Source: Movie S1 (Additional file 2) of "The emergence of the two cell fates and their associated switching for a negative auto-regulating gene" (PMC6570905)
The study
The authors built a synthetic circuit in Escherichia coli (K-12 MG1655), integrated in the chromosome, in which the repressor TetR, fused to the yellow fluorescent protein Venus, represses its own promoter. The inducer anhydrotetracycline (aTc) binds TetR and releases it from DNA. They measure TetR-Venus in single cells at different aTc doses and over time.

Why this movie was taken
To follow expression in live cells of strain MG::PR-8T (a circuit with mutated TetR operators) as they grow and divide under constant 1500 ng/mL aTc, after about 3 h of pre-culture with aTc. Cells lie on an agarose pad in a flow chamber at 37 °C with fresh medium. Single greyscale panel, apparently the Venus fluorescence channel (514 nm laser, 100x objective); brighter means more TetR-Venus. The caption states one image every 5 min for 225 min in total, but the file has about 55 frames, more than that implies, so exact times are unsure. No clock or scale bar is visible in the first and last frames.

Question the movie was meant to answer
How does TetR-Venus fluorescence in individual cells and their descendants behave over time under constant inducer?

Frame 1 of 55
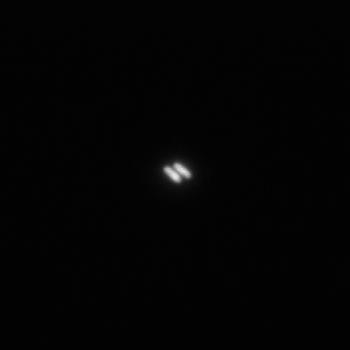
The circuit in these two *E. coli* cells is a self-limiting loop: TetR-Venus binds operators in its own promoter and blocks its own transcription. aTc enters the cell and binds TetR, and the bound repressor lets go of DNA, so synthesis rises until enough new TetR accumulates to titrate the inducer and restore some repression. In PR-8T the operators are mutated, which probably weakens TetR's grip and changes where that balance falls. Venus reports total TetR, whether free or aTc-bound, so brightness does not directly show how repressed the promoter is. Stable proteins in growing bacteria are lost mainly by dilution, so holding a level through successive divisions requires continued synthesis. The movie asks whether descendants hold, drift from or fluctuate around their starting level while inducer stays constant.

After about 3 h with aTc, both founders are already expressing strongly: each short rod is bright along its whole length, as expected for repressor spread through the cytoplasm and nucleoid rather than gathered in a focus or polar aggregate. Their similar brightness suggests similar TetR-Venus concentrations. Lying side by side, they may be recent sisters, though their division was not filmed. Neither shows a clear constriction, and one frame cannot tell whether expression is steady or still climbing.

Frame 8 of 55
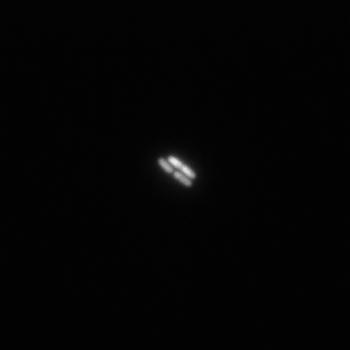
The two founders are now making TetR-Venus at different rates relative to their growth, although both sit in the same inducer. The lower-left cell elongates, pinches at midcell and splits into two daughters that share a similar, clearly lower brightness. Its dimming starts before the constriction closes, and division splits protein and volume together, so the drop reflects synthesis falling behind growth. Growth nearly doubles its combined length while the signal falls by less than half, so some synthesis probably continues.

Its neighbour lengthens less and stays as bright or becomes slightly brighter, so its synthesis at least matches dilution. It is only now constricting, with two similarly bright halves. Faster growth in the dimming cell probably accounts for part of the gap; differing promoter bursts or intracellular aTc could supply the rest. Bleaching alone would not separate such close neighbours, though a focus difference may contribute. The early similarity in level was therefore not a shared, tightly held set point.

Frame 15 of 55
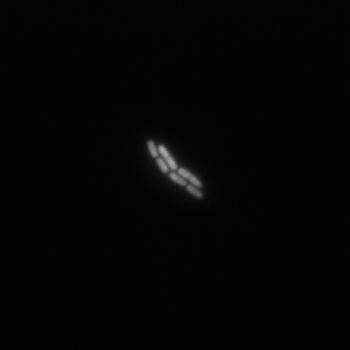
Both lineages now lose TetR-Venus concentration, because synthesis falls behind growth throughout the small colony, and the brighter one falls furthest. Its cell finishes dividing, and both daughters then dim as they lengthen, well before either divides again. Their combined length grows roughly 1.7-fold while brightness falls by about a third, so total protein rises only slightly. In the dimmer lineage both cells divide, the one nearer the lower right first, giving four. Its total length rises about 1.8-fold and brightness falls by roughly a fifth, so it makes more new TetR-Venus than its neighbour but still not enough to match dilution.

The gap between the lineages therefore narrows without closing. Autorepression would do this, because excess TetR titrates aTc and restores repression, but constant synthesis plus dilution would also pull lineages together. Bleaching may add to the common decline. The cell at the lower-right tip looks dimmest, but its mother was already dimmer toward that end before dividing. Diffusing protein should even out within one cytoplasm, so part of that gradient is probably optical. The bright lineage still lags in its division cycle, and elongation bends the paired rows into an arc.

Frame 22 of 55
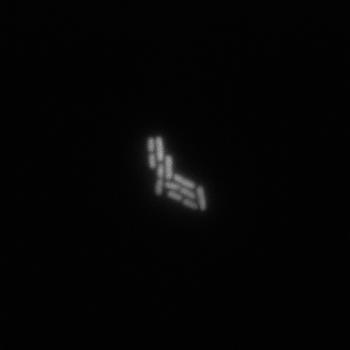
The circuit is now close to balance: both lineages add TetR-Venus almost as fast as growth dilutes it. In the brighter lineage, both cells complete division early and the four daughters then elongate. Later the four cells of the dimmer lineage divide almost together, bringing the colony to twelve. Each lineage gains roughly 1.7-fold in length, yet its brightness falls by less than a tenth, and most of that comes in the first interval or two. Steady bleaching would not stop like this, so synthesis has probably caught up with growth.

Convergence is incomplete. Most descendants of the brighter founder remain slightly brighter, but its outermost cell now resembles its dimmer cousins, while the lowest branch of the other lineage is the dimmest. Most sisters start out similar. The exception is the brighter founder's lower pair, whose outer sister is about 15 to 20% dimmer from birth. Their mother already looked dimmer toward that tip before she divided, so a partly optical gradient is likelier there than unequal partitioning. Elsewhere inheritance plus uneven synthesis and growth probably dominates.

Elongation also buckles the paired rows: cells pivot where their poles meet and slide side by side, packing into a kinked microcolony. Individual rods stay fairly straight, so the bend lies mainly between cells.

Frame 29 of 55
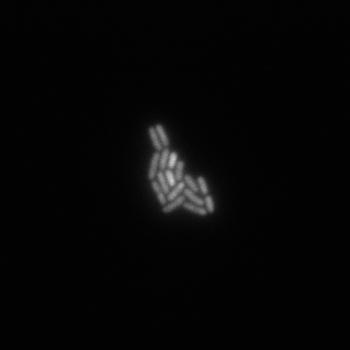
Two sister cells break from the balance: TetR-Venus synthesis now outruns dilution in both. Their mother, a descendant of the brighter founder, divides early in the interval. The sisters climb together to about 1.3 times her brightness, each lengthening only about a fifth after birth, whereas many neighbours elongate by about half. Slow growth reduces dilution but cannot raise concentration by itself, so the promoter must still be active. The matched rise suggests an inherited shared state, perhaps slowed growth, more intracellular aTc or a promoter burst, rather than unequal partitioning.

The "close to balance" reading holds for most other cells, which move only modestly and in both directions: several in the upper limb dim by about a tenth, while a few near the sisters brighten by up to a fifth. A focus change is therefore an unlikely cause of the sisters' larger rise, though it could add to it. As in the first excursion, brightening accompanies weak elongation.

The brighter founder's other three descendants also divide, giving sixteen cells without comparable brightening, so division alone does not trigger it. Growth meanwhile pivots cells into chevrons.

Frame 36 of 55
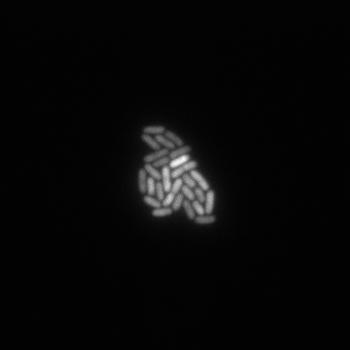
TetR-Venus levels spread apart across the whole colony: cells in the lower and right-hand part brighten while the upper limb dims. About a dozen lower and right-edge cells rise by a fifth to two-fifths while growing and dividing, so their synthesis clearly outruns dilution. Eight upper-limb cells drift dimmer as they grew. Those eight descend from both founders, so the dim limb is not a single family, and local conditions or optics may contribute alongside inheritance. A focus gradient could add to this regional contrast, but not to a single bright cell wedged between dimmer ones.

The two bright sisters also part ways. One becomes the brightest cell in the colony, gaining about 30% in brightness while lengthening by about a third, so its total protein rises strongly. The other lengthens by more than half and ends near its starting level, so it makes TetR-Venus in proportion to growth. Neither has divided, so unequal partitioning cannot explain the split. Their difference lies in growth, promoter activity or intracellular aTc, and the shared state lasted less than one cell cycle.

Twelve other cells divide, counting one deep pinch, giving about 28. Constant inducer therefore maintains expression without a uniform level. Growth also folds the chains into a more compact microcolony.

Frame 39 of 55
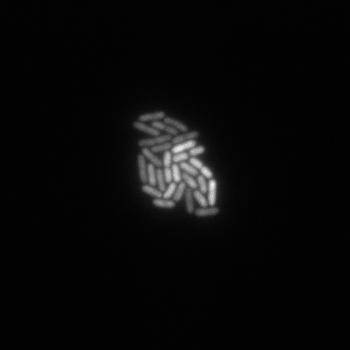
The brightest cell stops accumulating TetR-Venus concentration, while a cell at the right edge is still gaining it. The former lengthens by about a fifth and dims by only 5 to 10%, so it still makes protein but no longer faster than growth dilutes it, and it remains the brightest or nearly so. Feedback could do this, with accumulated TetR titrating aTc and restoring repression, but the end of a promoter burst would look the same. The right-edge cell brightens by about 15 to 20% while lengthening only slightly more than a tenth, so it must be making new protein. Its end-on neighbour stays dim, which argues against focus.

Three bright cells divide, including the peak cell's sister, bringing the colony to 30. Each daughter pair starts out similarly bright, again pointing to nearly equal partitioning. The right-edge cell's own sister, lying end to end with it, brightens too before it splits, so both rises precede division.

Upper-limb cells elongate substantially and dim slightly further, two of them now deeply pinched, so faster growth probably helps keep that branch low.

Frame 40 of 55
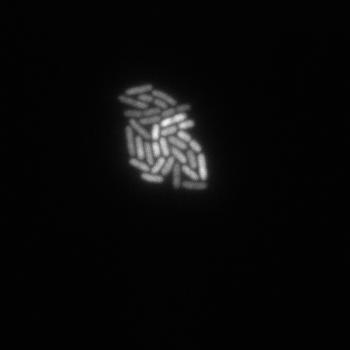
Three dim cells in the upper limb complete septation almost together, bringing the colony to 33. Each daughter pair keeps its mother's dim level to within a modest difference, so this branch passes on its low TetR-Venus concentration rather than creating it at division. The brightest cell is next in line: it now pinches at midcell with both halves still bright, so its recent dimming has paused.

The two short daughters of the peak cell's sister, lying end to end, brighten relative to the cells immediately beside them, while the right-edge cell dims by only a few percent. The rise is abrupt for one interval, and the whole colony has shifted far across the field. Its cells change partly according to where they land, as expected if illumination is uneven, so much of the brightening is probably optical. The right-edge cell essentially holds the level it reached by the last note, which leaves its earlier rise intact.

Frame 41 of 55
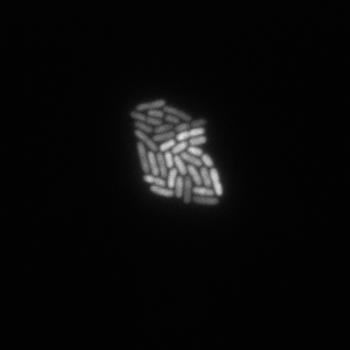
The brightest cell completes division, and its two daughters remain well above their dim neighbours, so the high TetR-Venus concentration passes into a new generation. Both are slightly dimmer than in their mother, perhaps as feedback and dilution bring the level down. A dim upper-limb cell also splits into two similarly dim daughters. A third, at the lower left, has pinched almost completely, bringing the colony to about 36 if it is counted as divided. Its outer half looks brighter; uneven illumination is likelier than unequal partitioning, since the two halves share one cytoplasm until now and other pairs match more closely.

The right-edge cell stays bright while it elongates, and the two short daughters of the peak cell's sister fall back a little as the colony shifts again. With no growth or division to drive such a quick rise and fall, these small changes report position in the field more than synthesis. All three cells stay well above the upper limb, so their high level is probably real.

Those short sisters no longer lie in line: the upper one has pivoted away, and cells below have swung round too. Growth pressure probably drives this tighter packing.

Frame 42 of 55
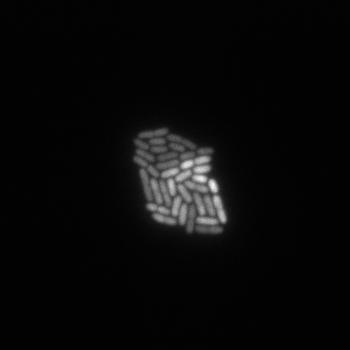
Septation now spreads through the dim upper-limb branch while high TetR-Venus persists in several families elsewhere. One left-flank cell in the limb separates into two dim daughters, and two cells along the top edge pinch deeply, giving about 39 cells if those count as divided. Each pair stays similarly dim, so the low concentration passes on through another round. The pinched lower-left cell also separates into two nearly equal daughters, which supports uneven illumination, not unequal partitioning, as the cause of their earlier difference.

The brightest cells are now the two short sisters just above the right-edge cell, its nieces, which brighten while that cell dims by about a tenth. The two short daughters of the peak cell's sister, farther inside, dim as well. The colony has shifted far across the field again, so part of this exchange is probably illumination. The right-edge cell stays far above adjacent rods, consistent with the high expression it built up before this interval. One of the peak cell's daughters, the outer, looks dimmer than its sister, and the same caution applies. The right-edge cell itself is beginning to constrict.

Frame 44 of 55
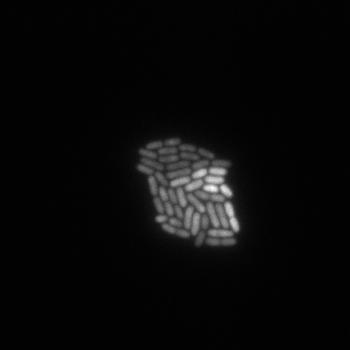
Division now spreads from the dim upper branch into the rest of the microcolony, and it still does not reset TetR-Venus levels. Three parallel cells along the lower left flank and the dim cell at the bottom split first. The right-edge cell, a central cell and two cells along the lower border follow, bringing the count to about 47 if deep pinches are included. Near-simultaneous division of adjacent cells suggests related cells with similar cycle timing. Bright mothers give bright daughters and dim mothers dim ones, so partitioning stays close to equal across the expression range.

Averaged over the colony, however, TetR-Venus falls by about 6% while cell area grows by about a tenth, so synthesis slips slightly behind growth, or bleaching tips the balance.

The peak cell's daughters look nearly alike again. The two short sisters above the right-edge pair and that pair itself all stay bright together, and these four are close relatives, daughters of two sisters. Upper-branch cells stay dim, so constant aTc still supports neighbouring high and low states, though not necessarily two discrete ones.

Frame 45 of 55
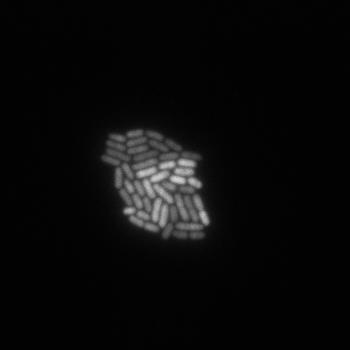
The growth cycle moves on while TetR-Venus levels probably change little. Cells already pinched at the last note finish separating: the pairs along the lower-left border and at the bottom now have clear gaps, as do the two dim cells beneath the bright cluster. The count stays near 47, and most rods lengthen only slightly.

Brightness shifts more than this growth could cause. Cells in the bright cluster's inner part and at the lower-left corner brighten, while the short sisters and right-edge pair dim. The colony has also shifted far across the field, and each cell's change follows the place it lands in, so fixed uneven illumination explains nearly all of this side-to-side trade.

The upper right-edge daughter dims more than its sister. Near-equal partitioning and stable protein make a real loss this fast unlikely, so the pair has probably kept most of its shared high level. The bright cluster still stands out against the upper branch, which stays dim despite the move, so that contrast is probably genuine.

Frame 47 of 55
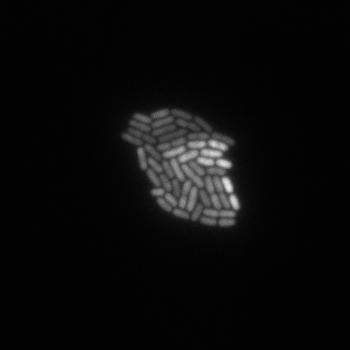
Another round of septation runs through unequally expressing cells, and TetR-Venus again passes to daughters at about the mother's level. Two dim upper-limb cells pinch or split, as does the dim cell bordering the bright cluster. One brighter central rod, the two parallel cells inside the right-edge pair and the long cell on the lower border also divide, giving about 54 cells if deep pinches count. Several of these divisions fall among close neighbours, so related cells are probably still loosely in step. Colony-average TetR-Venus drifts down by a few percent, so synthesis still lags slightly behind growth.

The right-edge sisters first even out, then both brighten sharply with almost no elongation, which makes their earlier mismatch look optical. The inner cluster and lower-left corner cell lose their recent gain as the colony shifts back, also too fast for dilution. Fixed uneven illumination accounts for most of these reversals. It cannot make the sisters outshine the rods touching them, so that contrast reports truly higher TetR-Venus. The upper branch stays dim.

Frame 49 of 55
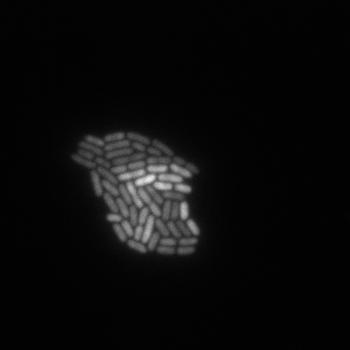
Growth and septation carry on in both low and high TetR-Venus states, and the low state again survives division. Two upper-limb cells already pinched finish separating, and the long dim cell inside that branch nears separation. The dim cell at the outer end of the branch splits into two daughters at least as dim as their mother, directly beside bright cells. A mid-level central rod also divides into a similarly bright pair, bringing the count to about 57 with deep pinches included.

The right-edge sisters dim sharply while an inner member of the bright cluster becomes the brightest cell. Neither grows enough to explain this through dilution, and the trade again follows a large colony shift, so it is probably mostly optical. What persists is the ranking of whole groups.

Elongating daughters now kink where their poles meet: the upper right-edge sister swings away from its partner's axis, deepening a notch in the colony edge as growth pressure is relieved there.

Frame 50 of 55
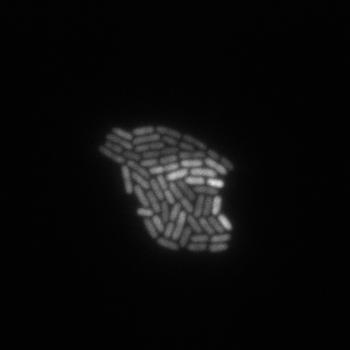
Division now reaches the bright cluster, and the high TetR-Venus state passes through septation much as the low one has. The long rod at the cluster's inner end splits into two still-bright daughters that differ only slightly. The bright central rod, already narrow at midcell, also separates into a closely matched pair. In the dim upper limb, the long inner cell finishes dividing and the rod above it pinches, bringing the count to about 60. Cells at opposite ends of the expression range are therefore dividing within the same short interval, so a high repressor level does not visibly block division.

The cluster's outer short cell becomes the brightest and the lower right-edge sister brightens, while the previous brightest cell dims. None lengthens enough for dilution to matter, and the colony has moved again. Cells change according to where they land in the field, so fixed uneven illumination probably drives most of this reversal. The dim rod just beneath the outer short cell stays far dimmer than its neighbour wherever the colony lies, so their difference in TetR-Venus is probably real.

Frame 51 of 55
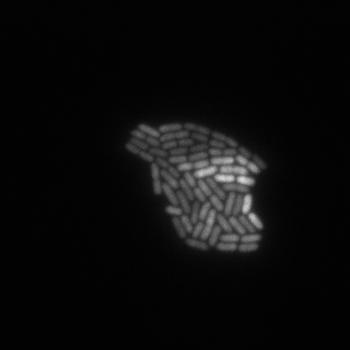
Septation sweeps through the dim upper limb, where about six rods split almost together into closely matched daughters. A neighbouring rod at the limb's base also divides, bringing the colony to about 67 cells. These cells divide with little change in brightness, so the branch keeps making TetR-Venus at a low, heritable level while growth dilutes it. Related branches probably remain loosely in step. One bright-cluster rod at the outer edge also splits into two similarly bright daughters, and another pinches at midcell, again showing that high expression does not block division. Fewer bright cells divide here, which fits slower growth helping to keep them concentrated, though a difference in cycle phase would look the same.

The outer short cell and its end-on neighbour now match in brightness, as do the two right-edge sisters, with almost no elongation. The fast convergence supports an optical cause for the last mismatch, but both pairs remain far above adjacent dim rods, so their high TetR-Venus is probably real.

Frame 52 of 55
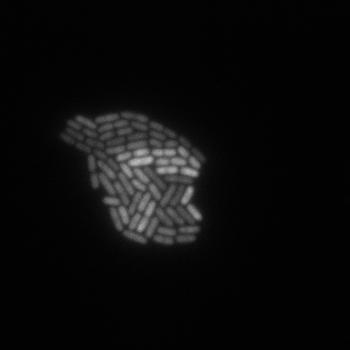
The bright cluster now takes its turn in the division cycle, and high TetR-Venus again passes to daughters without a reset. The rod that had pinched there separates into two closely matched cells, and the longer rod along the cluster's upper side pinches deeply into similarly bright halves. Because these follow the dim limb by only one interval, a modest phase lag may contribute to their recent scarcity of divisions, alongside slower growth. A dim left-flank rod also splits into an even pair, bringing the colony to just over 70.

A long central rod divides too, but its lower daughter looks slightly brighter than its sister. The mother was nearly uniform, so uneven illumination is likelier than unequal partitioning. The right-edge sisters dim sharply without elongating as the colony shifts again, mostly another illumination effect, yet they still outshine adjacent rods. The upper sister pivots with its two parallel neighbours, sharpening the edge notch, probably under growth pressure.

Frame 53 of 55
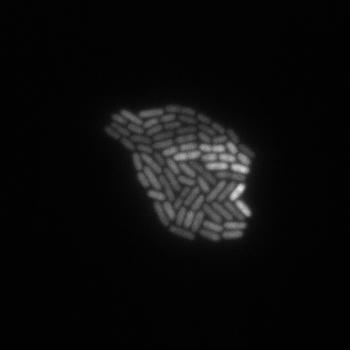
Septation advances in one long dim rod directly beneath the bright cluster, which now pinches into two matched halves, so low TetR-Venus again passes on nearly unchanged. Otherwise growth mainly widens gaps between pairs that had already pinched, including one along the top edge and one lower in the interior, and the count is about 74. In the bright cluster, the upper-side rod stays deeply constricted with two similarly bright halves, so high and low states are again dividing side by side.

The lower daughter of the recently divided central rod now resembles its sister, which supports uneven illumination rather than unequal partitioning. The right-edge sisters brighten sharply, the upper one most, with little elongation, while the cluster's inner rods dim. This follows another large colony shift and each cell's change fits the place it lands in, so it is mostly illumination. The upper sister and its parallel neighbours pivot further, deepening the notch, probably as growth pressure is relieved at the free edge.

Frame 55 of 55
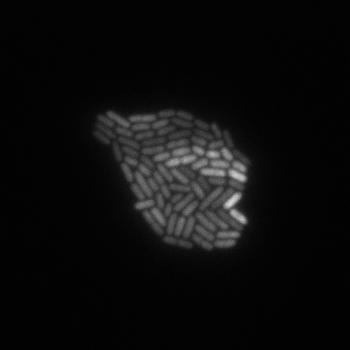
Septation reaches the dim interior and left flank, and the circuit ends with continued expression but no uniform level. Three roughly parallel rods there each divide into shorter pairs, the bottom rod pinches, and the dim rod beneath the bright cluster separates, bringing the count to just over 80 with deep pinches included. These daughters match in TetR-Venus, as do the halves of the cluster's long rod, which is now nearly separated. Average concentration slips by about another 5% as cell area grows by about a tenth, so synthesis still trails growth, unless bleaching supplies the difference.

The right-edge sisters stay far brighter than the rods touching them. They lengthen little and have not divided since their birth near frame 44, so slow growth probably helps keep protein concentrated, though synthesis must have built it up.

Overall, under constant aTc, expression persists from two founders through roughly five rounds of division. The colony average falls early, recovers slightly and then falls again from about frame 42. Near-equal partitioning carries levels forward, while uneven synthesis and growth probably let branches drift apart: the brightest cells now all descend from the brighter founder, but so does part of the dim limb. This supports heritable, slowly fluctuating levels; a few bright cells cannot establish two stable states.

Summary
TetR-Venus represses its own promoter; aTc releases it from DNA, so synthesis should rise until new repressor titrates the inducer. Two bright founders grow to just over 80 cells, a little over five doublings. If 55 frames span the captioned 225 min, that is roughly 40 to 45 min per doubling; at a true 5 min per frame (270 min) it is about 50 min. Times below use 225 min.

Colony-average TetR-Venus moves in three phases. It falls about 40% by frame 16 (about 60 min), while area triples, so synthesis lags behind growth. It then recovers by about 15% up to frame 41 (about 165 min), when cells make protein slightly faster than they dilute it. It falls by about a third from then to frame 55. Meanwhile cells diverge. One lineage dims first, by frame 8. Two sisters brighten by about 30% by frame 29 (about 115 min), and one continues to a peak at frames 36 to 37 (about 145 to 150 min) and divides at frame 41. By frame 36 a dozen lower and right-edge cells have also risen and an upper limb is dim. Newborn sisters usually differ by only about 5%, so differences arise mainly between divisions.

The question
Partly answered. Under constant aTc, expression persists in every visible descendant, but at no fixed or uniform level. The spread widens from frame 22 to frame 44 and then holds, with the brightest cells nearly twice the median (frames 44 to 55). High and low levels both pass through division (frames 41, 50 to 53), so levels are heritable over a generation or more but drift. In frame 55 the brightest dozen cells all descend from the brighter founder, yet the dim limb includes descendants of both. The movie does not show whether there are two stable states, or how much of either decline is bleaching. From about frame 40 the colony shifts repeatedly across fixed bands of uneven illumination, which explain most of the rapid flicker (frames 45, 47, 49 to 53); contrasts between touching cells survive it.

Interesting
1. Brighter cells grow more slowly. Among undivided cells after frame 29, elongation rate falls as relative TetR-Venus rises (rank correlation about -0.5), and the brightest elongate at about half the rate of the dimmest. The right-edge sisters have not divided since about frame 44. Slow growth may concentrate protein, or high TetR-Venus may burden growth. Good confidence in the association here, low in its direction; the bright cluster does divide. Test: track growth and Venus in many lineages, with a constitutive second reporter.

2. Neighbours sharing medium differ sharply: dim rods touch the bright sisters in frame 55, and the dim limb also has free edges. Local aTc supply is therefore an unlikely main cause; promoter activity, growth or uneven uptake or efflux could be. The companion colony at the same dose and the one at 50 ng/mL also diversify from similar starting cells, so this is not peculiar to one colony or to high inducer. High confidence in the contrast, low in the cause. Test: vary efflux, and compare with an unregulated promoter driving Venus.

3. The founders' high level is not where the colony stays. The companion colony at the same dose starts dim, becomes somewhat brighter and later slips slightly, so the steep early fall here probably reflects unusually bright founders relaxing after transfer. Bleaching at a constant exposure would not by itself give a fall, a recovery and another fall. In other E. coli work aTc has a half-life of about 15 h at 37 °C and green light does not measurably inactivate it (PMC7395757), so inducer loss is less likely, though 514 nm was not tested in particular. High confidence in the three phases if laser power, focus and display scaling are steady; low in their cause. Test: image less often, and run constitutive-Venus and fresh-aTc controls.

